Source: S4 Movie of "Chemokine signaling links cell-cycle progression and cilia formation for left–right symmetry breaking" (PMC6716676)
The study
The authors use zebrafish embryos to test what the chemokine receptor Cxcr4a does in left-right patterning and in Kupffer's vesicle (KV), a transient ciliated organ with a central lumen. Cilia inside KV normally drive a directional fluid flow.

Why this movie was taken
It looks at KV cilia in a living cxcr4a um20 mutant embryo (maternal-zygotic unless stated otherwise) at the 10-somite stage; S3 Movie is the wild-type counterpart. The mutation deletes five amino acids in the receptor's second transmembrane domain. The embryo was embedded in 3% methylcellulose and filmed in bright field with a high-speed camera and a 100x oil objective. There is no fluorescent marker; grey levels are transmitted light. Single panel, stated as dorsal view with anterior to the top. Methods give recording at 500 frames per second and playback at 25. About half of the file's 501 frames appear to be repeats, so the real time per file frame is unsure. No clock, label or scale bar is visible.

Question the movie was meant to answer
What is the motility of KV cilia in a cxcr4a mutant embryo?

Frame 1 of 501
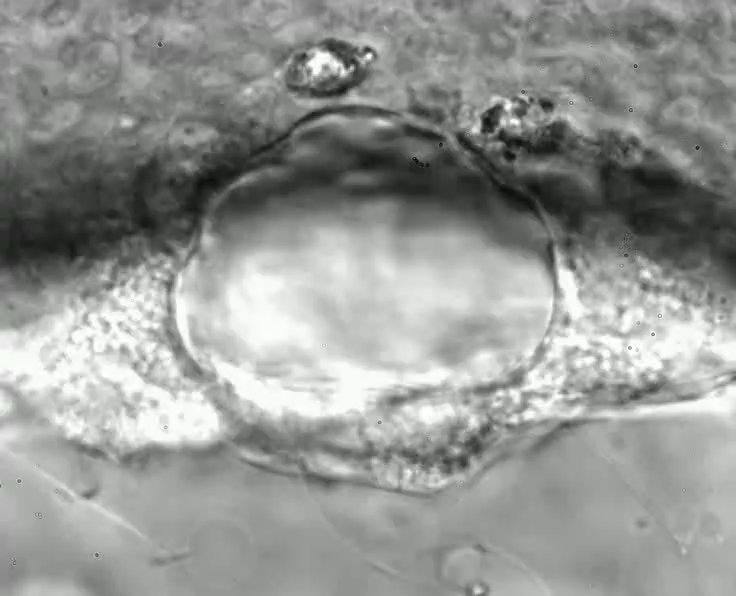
Kupffer's vesicle in this cxcr4a mutant has formed a closed, fluid-filled organ: a thin, continuous, smoothly curved boundary encloses one broad, clear lumen. Inflation has therefore not failed outright, although without a scale bar I cannot say whether lumen size is normal. The frame does not resolve cell borders; that the lining is a single epithelial layer is known from other work.

In zebrafish generally, the lining cells descend from dorsal forerunner cells, pump ions and water into the lumen, and each extend one cilium from the apical surface. Dynein motors bend the motile cilia, and their tilted rotation, with more cilia packed anteriorly, drives a leftward flow across the anterior lumen. That flow lowers dand5 on the left, releasing the Nodal ligand Southpaw to set organ asymmetry.

Cxcr4a is a G-protein-coupled chemokine receptor, and the deletion in its second transmembrane helix probably impairs it. A laterality defect could arise from too few, short or immotile cilia; this movie tests motility.

Beating cannot be judged from one frame. A faint streak meeting the right lateral wall might be a cilium, but a still cannot separate it from out-of-focus epithelium. Granular tissue flanks the vesicle, and two refractile bodies, possibly dying cells, lie just outside its anterior wall.

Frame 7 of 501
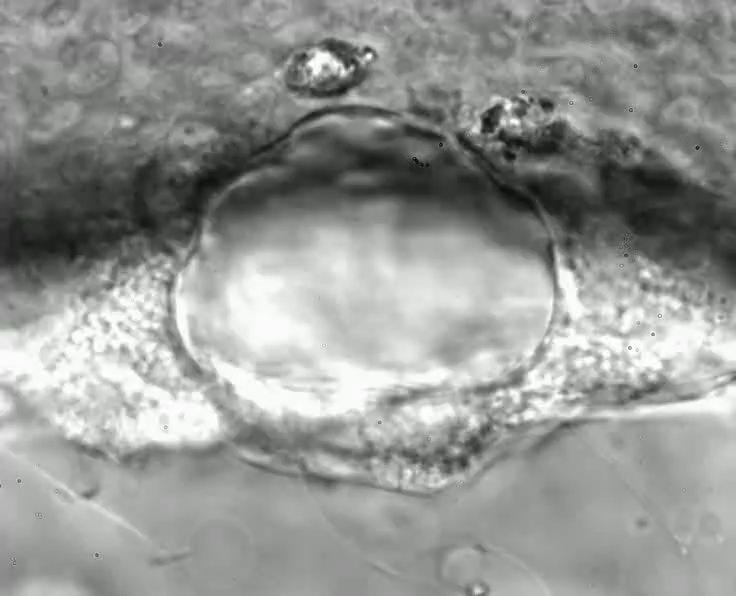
The vesicle shows no change over this interval: the lumen outline and the flanking granular tissue hold their positions. That is expected of the organ itself, because ion-driven inflation and cell-shape change in KV take minutes to hours, whereas these six file frames span at most about 12 ms at the stated recording rate.

Cilia work on a much faster scale. In wild-type zebrafish, KV cilia beat at about 37–40 Hz by the 5- to 8-somite stages [PMC5608511], so a motile cilium could cover close to half a turn here. The opening file frames are near-copies of one another, however, so they cannot report movement that fast. Their stillness says nothing about whether the mutant's cilia are paralysed, nor whether the streak at the lateral wall is a cilium.

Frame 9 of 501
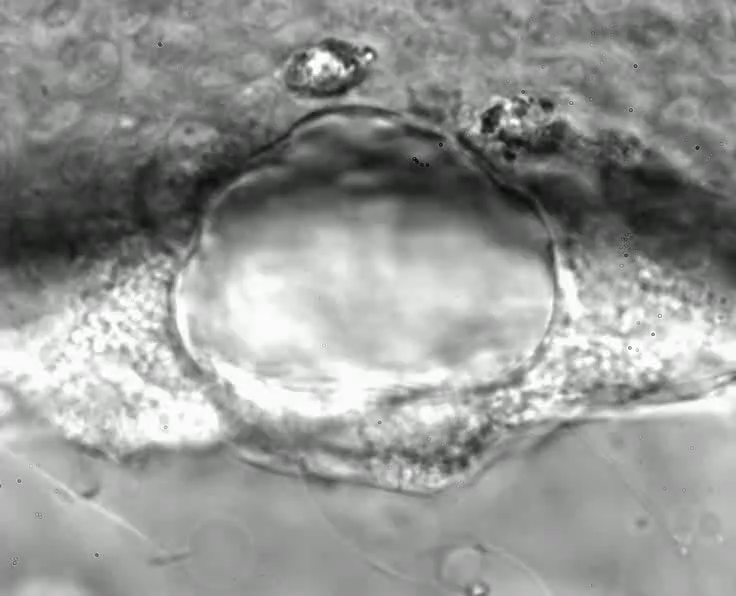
Kupffer's vesicle did not visibly change: its wall and the surrounding tissue hold position, and no cilium can be followed through the lumen. These two file frames span only about 4 ms, or roughly a sixth of a turn at wild-type KV rates, so a beating cilium would have moved only a little. Texture sharpens over fixed tissue and lumen together as the compressed picture refreshes, which would mask such a small step. Whether loss of Cxcr4a function affects dynein-driven motility cannot be read here, and the steady streak at the lateral wall is likewise uninformative.

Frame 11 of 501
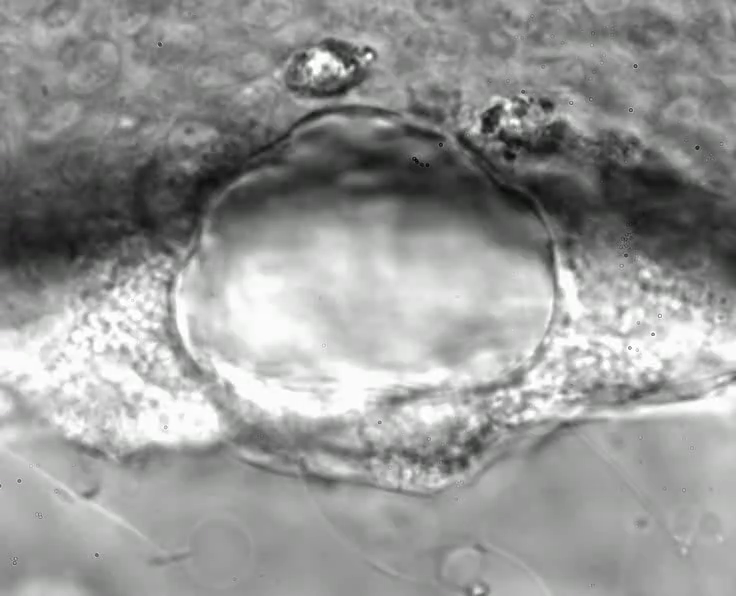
A ciliary tip may be coming into view beside the vesicle's left lateral wall: a small dark mark appears in the lumen a short way in from that wall within this step of about 4 ms. A rotating cilium crossing focus could do this. The reading is tentative, because texture also sharpens over static tissue as the compressed picture refreshes.

The rest of the organ holds still. The lumen boundary, the flanking granular tissue and the two refractile bodies outside the anterior wall keep their positions, so the embryo is not drifting. The streak meeting the right wall keeps its angle, which suits fixed epithelial relief, but one doubtful structure cannot tell us whether dynein-driven beating fails across the mutant vesicle.

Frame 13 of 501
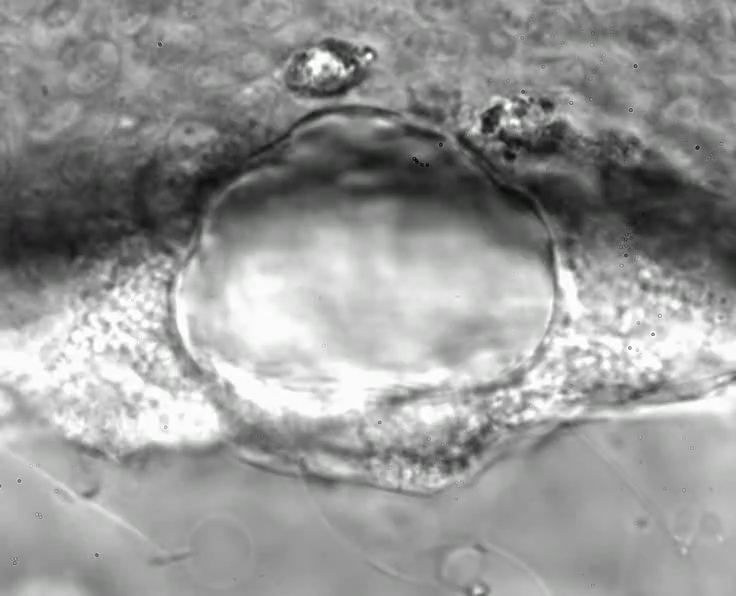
The candidate ciliary tip beside the left lateral wall is still present: the small dark mark stays at the posterior end of its position while the wall next to it and the granular tissue outside keep still. This step adds only about 4 ms, too little for more than a sixth of a turn at wild-type KV rates, so its near-constancy fits a beating cilium, a resting one or leftover picture texture equally well.

Elsewhere the lumen boundary and the shading from epithelium above and below focus are fixed. The record now covers about 24 ms, but the first part of it was effectively frozen, so the mutant's ciliary motility is not yet decided, and with no particle drifting in the lumen, neither is its flow.

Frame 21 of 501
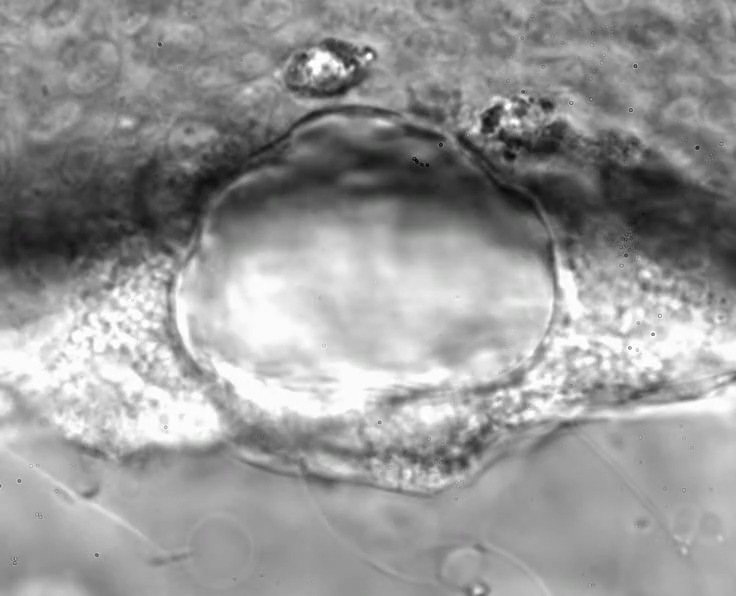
Cilia are beating in the mutant vesicle. Beside the left lateral wall a slender shaft emerges at its anterior end and tilts out into the lumen by the end of this step. Beside the right wall a thin dark line appears close to the epithelium and sweeps inward, away from it. Both shift from one file frame to the next while the wall, the flanking tissue and the fixed streak keep their positions, so drift of the embryo cannot explain them. The marks are faint and emerge best against the unchanging background.

Because these shafts occupy a new position in each file frame, the frames are separate exposures, and this step lasts about 16 ms at the stated recording rate. Movement of several micrometre-long shafts on that timescale requires dynein-driven bending, so loss of normal Cxcr4a has not paralysed these cilia. The streak crossing the right wall's shaft stays put and is probably epithelial relief.

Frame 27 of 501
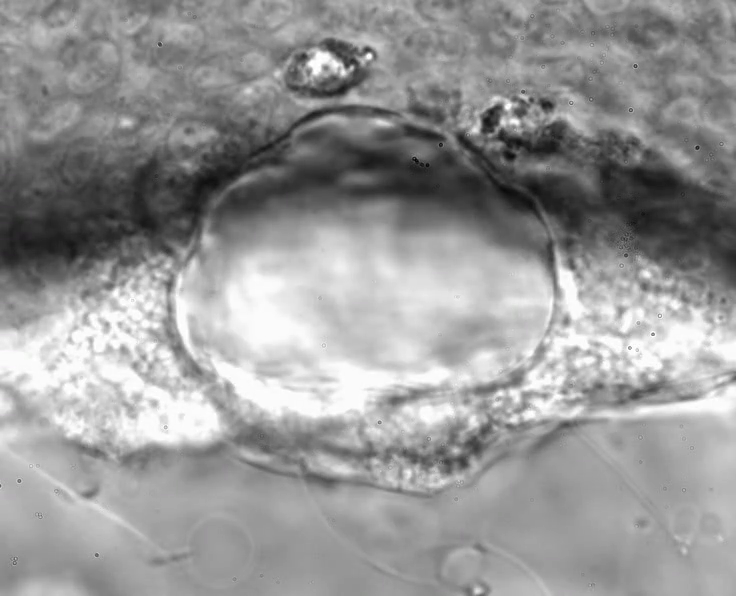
The left-wall cilium swings through the posterior part of its orbit: its tip travels from the anterior side of its sweep, out through the lumen, to the posterior side within about 12 ms. The right-wall cilium reaches the innermost part of its stroke, bends, and then fades as it probably leaves the focal plane. Appearing in one part of the turn and vanishing in another is what a shaft rotating on a tilted cone would do in a thin optical section.

The lumen boundary and flanking tissue remain still, as does the streak at the right wall. Two cilia on opposite walls are therefore moving independently of the tissue, which supports preserved dynein activity in this cxcr4a mutant. No particle in the lumen shows the flow they produce.

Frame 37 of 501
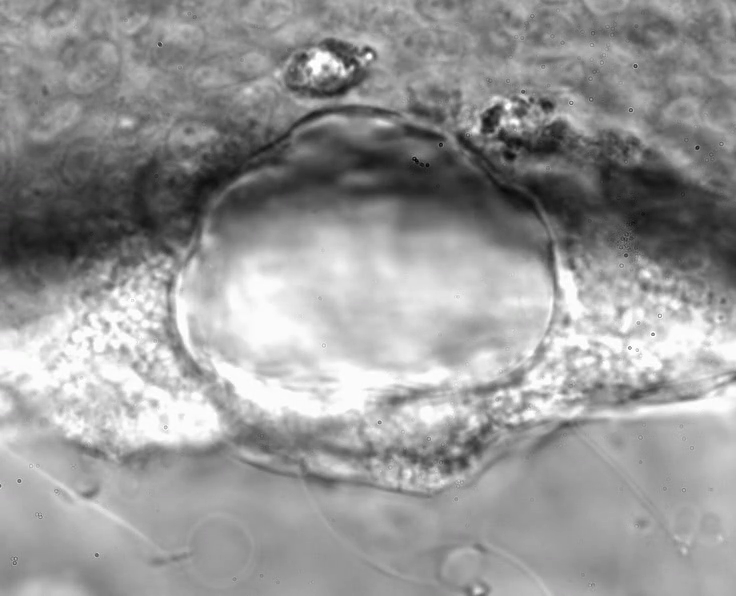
The left-wall cilium completes a turn: its tip leaves the posterior extreme, the shaft comes back close to the wall, and the tip reappears anteriorly and swings out again, so its position now closely matches the one about 16 file frames, or 32 ms, earlier. That is near 31 Hz, close to the 37–40 Hz averages reported for wild-type KV at slightly younger stages [PMC5608511]. Its outward stroke through the lumen runs posteriorly and its return hugs the wall, an ordered rotation rather than a twitch.

The right-wall cilium also comes back, reappearing beside the epithelium and sweeping inward again while the streak there stays fixed. Tiny dark specks overlying the lumen do not move, but similar specks lie across the whole field, even outside the embryo, so they are probably dirt in the optics and do not report stagnant fluid.

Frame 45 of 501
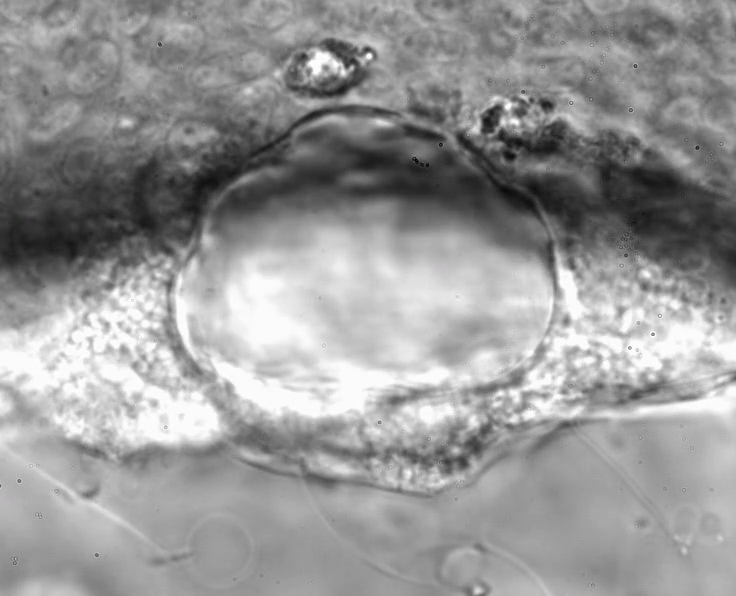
The left-wall cilium again carries its tip from the anterior to the posterior side of its orbit through the lumen, taking about 16 ms, or half its cycle. Beside the right wall the cilium is lost for a few file frames and then returns as a thin line close to the epithelium, beginning another inward sweep. The wall, the out-of-focus shading and the flanking tissue stay in register.

The two cilia are not in step, as expected for single cilia on separate epithelial cells that each drive their own axoneme. Repeated strokes of the same form at the same two sites make compression flicker an unlikely cause, so beating clearly persists in these cells despite the Cxcr4a deletion.

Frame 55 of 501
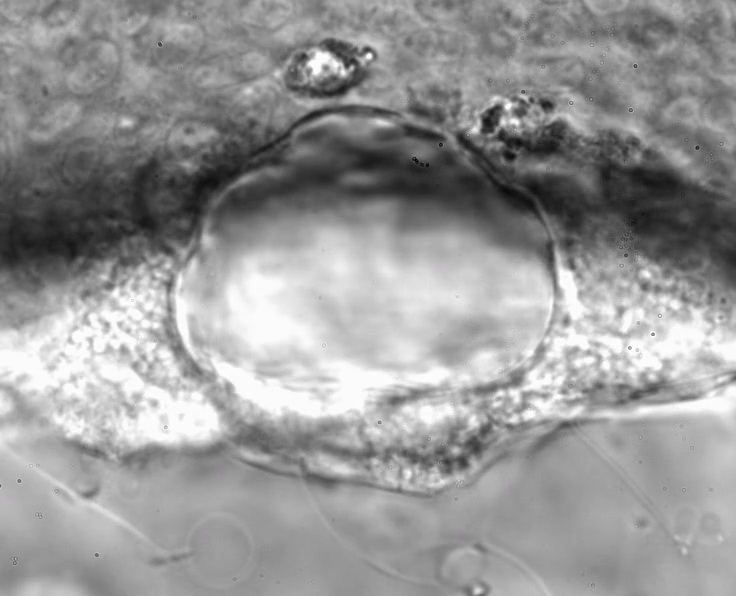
The left-wall cilium returns along the wall and starts a further outward stroke, having made more than two turns since it first came into clear view. Beside the right wall, one sweep finishes, the shaft drops out of sight, and the next begins as the step ends, about 12 file frames or 24 ms after the last. That corresponds to roughly 40 Hz, faster than the left-wall cilium, so the mutant's cilia do not share one rhythm.

The record now spans about 108 ms. The lumen boundary, the out-of-focus shading and the streak at the right wall have not moved, so the streak is probably epithelial relief; an immotile cilium could look similar, and a minority of KV cilia are normally immotile in wild type [PMC5608511].

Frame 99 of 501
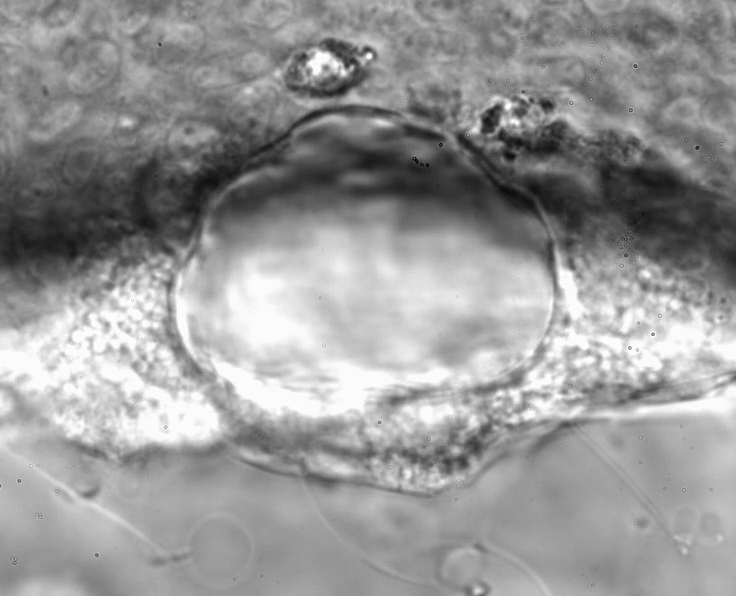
Several cilia now beat along the vesicle's lateral walls while the organ keeps its form. Over this step of about 88 ms the left-wall cilium makes nearly three turns. On the right side, further cilia near the anterior and posterior parts of the wall also flicker rhythmically, each at its own rate of roughly 38–46 Hz.

The most conspicuous right-wall cilium behaves less evenly. After one sweep it makes only short, shallow movements near the epithelium for about 40 ms, then resumes full inward sweeps at its previous pace. A cilium whose orbit tilts out of focus could look the same as one that briefly beats weakly, so I would not call this a stall. Its neighbours keep time throughout, which excludes a general change in the embryo or the recording. Dynein-driven motility is therefore widespread along this section of the mutant vesicle.

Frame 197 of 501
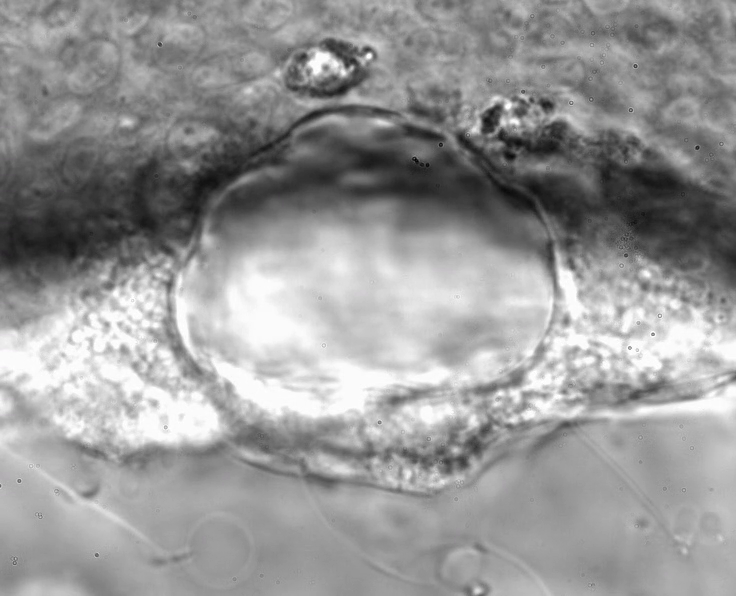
The lateral-wall cilia beat steadily: over about 196 ms the left-wall cilium makes about six turns at 31 Hz, and those along the right wall beat at roughly 38–46 Hz. The conspicuous right-wall cilium sweeps inward about every 25 ms, with one short stroke midway, and then disappears until its next pass. One sweep is seen per cycle, which suits a tilted cone with its far side out of focus. Fainter rhythmic flicker within the anterior and central lumen probably comes from cilia on the epithelium above or below this section.

A slower movement also recurs just outside the anterior wall, beside the nearer refractile body. A small dark structure sweeps across and fades about every 76 ms, near 13 Hz. It may be a cilium on a cell left outside the main lumen, or on a fold of the lining; its identity is uncertain.

The lumen outline is unchanged, and flow itself remains unseen.

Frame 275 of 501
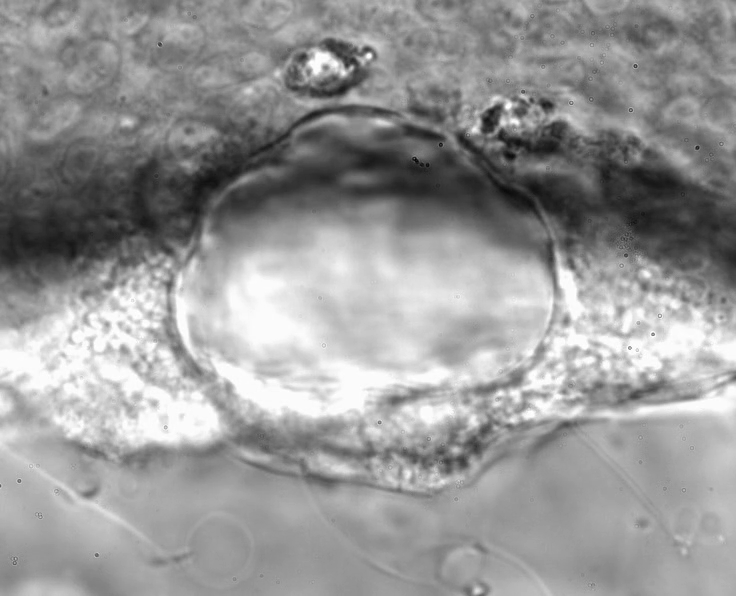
Beating continues without a visible change of rate: the left-wall cilium adds nearly five turns in this 156 ms step, and the right-wall cilia keep their separate rhythms. The conspicuous right-wall cilium sweeps inward about every 12 file frames, so it completes two beats in the time its neighbour on the left takes for about one and a half. These are beats of about 24 and 32 ms, near the 37–40 Hz averages of wild-type KV at slightly younger stages [PMC5608511] for the first and somewhat slower for the second.

Stable, individual frequencies are typical of cilia each driven by its own axoneme. They indicate that the dynein machinery and its supply of ATP are working in these mutant cells. The lumen boundary and flanking tissue hold still, and nothing in the fluid shows where it is being driven.

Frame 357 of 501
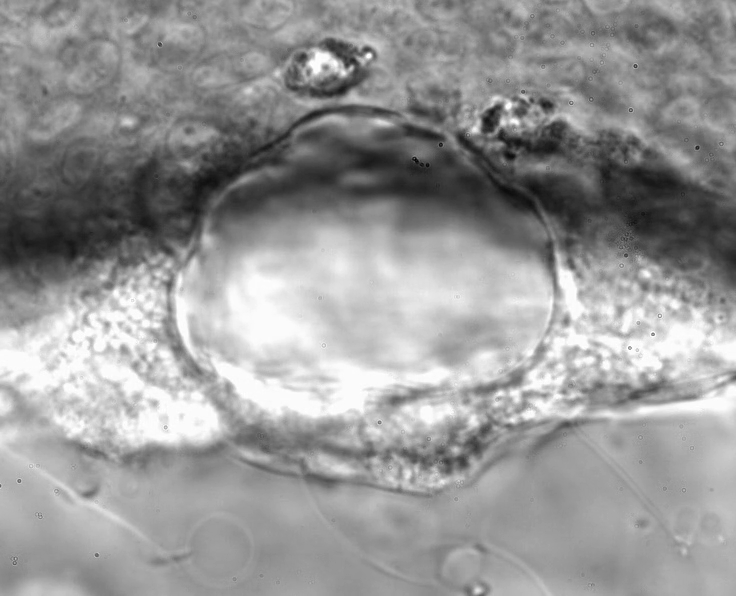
The mutant's cilia stay in a steady beating state. In this 164 ms step the left-wall cilium turns about five times, and the conspicuous right-wall cilium makes about seven inward sweeps at near 41 Hz, each starting close to the epithelium. The same stroke, repeated from the same base, marks a cilium anchored to an apical surface. The neighbouring right-wall cilia hold their rates as well.

The slow sweep outside the anterior wall, beside the refractile body, also continues at about 13 Hz. The vesicle's outline does not change, as expected over so short a time. Motility alone does not ensure effective flow: cilia number, tilt and placement matter too, and one focal plane cannot measure them across the organ.

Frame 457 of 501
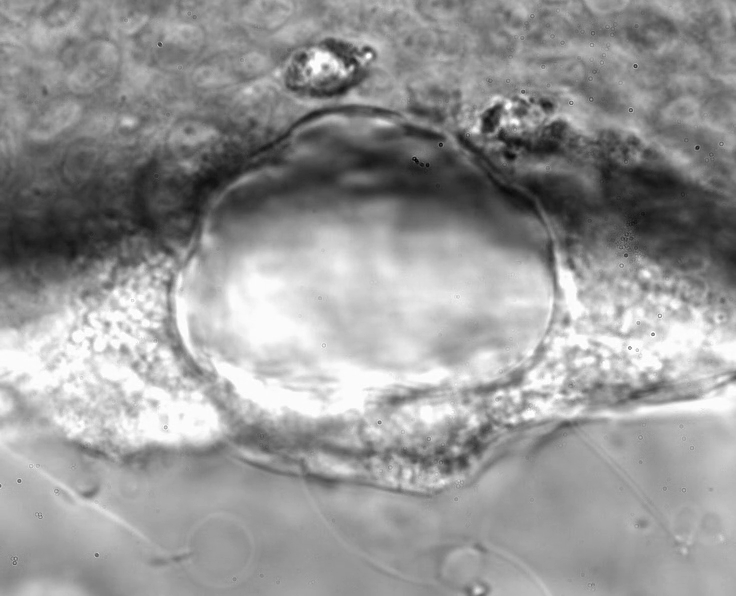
Most of the lateral-wall cilia keep an even beat, but the conspicuous right-wall cilium becomes irregular. After a few full inward sweeps it makes a series of short movements close to the epithelium for about 60 ms. It then makes one long sweep and, some 30 ms later, another that ends just before this frame as a thin line fading into the lumen. During the same 200 ms the left-wall cilium makes about six turns at its usual 31 Hz, and the other right-wall cilia hold 38–46 Hz.

The change is therefore local to one cilium. Its orbit may be wobbling in and out of focus, or its stroke may vary in size; a single plane cannot separate these. Whether such unevenness is commoner in Cxcr4a mutants than in wild type cannot be judged from one cilium. Dynein-driven motility itself clearly persists, so a laterality defect would have to come from something other than wholesale ciliary paralysis.

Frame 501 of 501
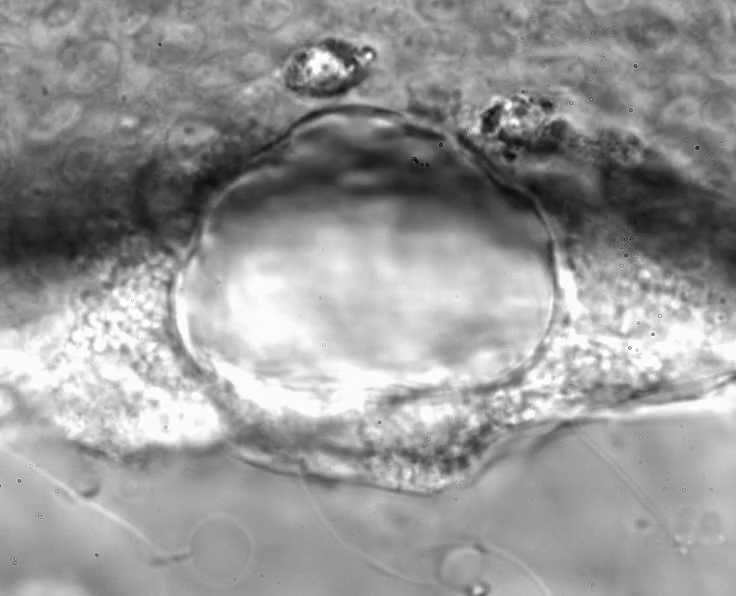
The vesicle ends the record with its cilia still beating. In this last 88 ms the left-wall cilium makes nearly three more turns, and the other right-wall cilia keep their rates. The irregular right-wall cilium is faint and moves little at first, makes one full inward sweep, drops from view, and starts to return at the end. The lumen boundary and flanking tissue match the previous frame.

The whole movie therefore covers about 1 s, during which the left-wall cilium turned about 31 times and the right-wall ones about 38–46 times, apart from the irregular cilium's missed strokes. The Cxcr4a mutation leaves these cilia motile at rates near those reported for wild-type KV. Altered cilia number, length, tilt or placement could still weaken flow, and none of these can be judged across the organ from this one plane.

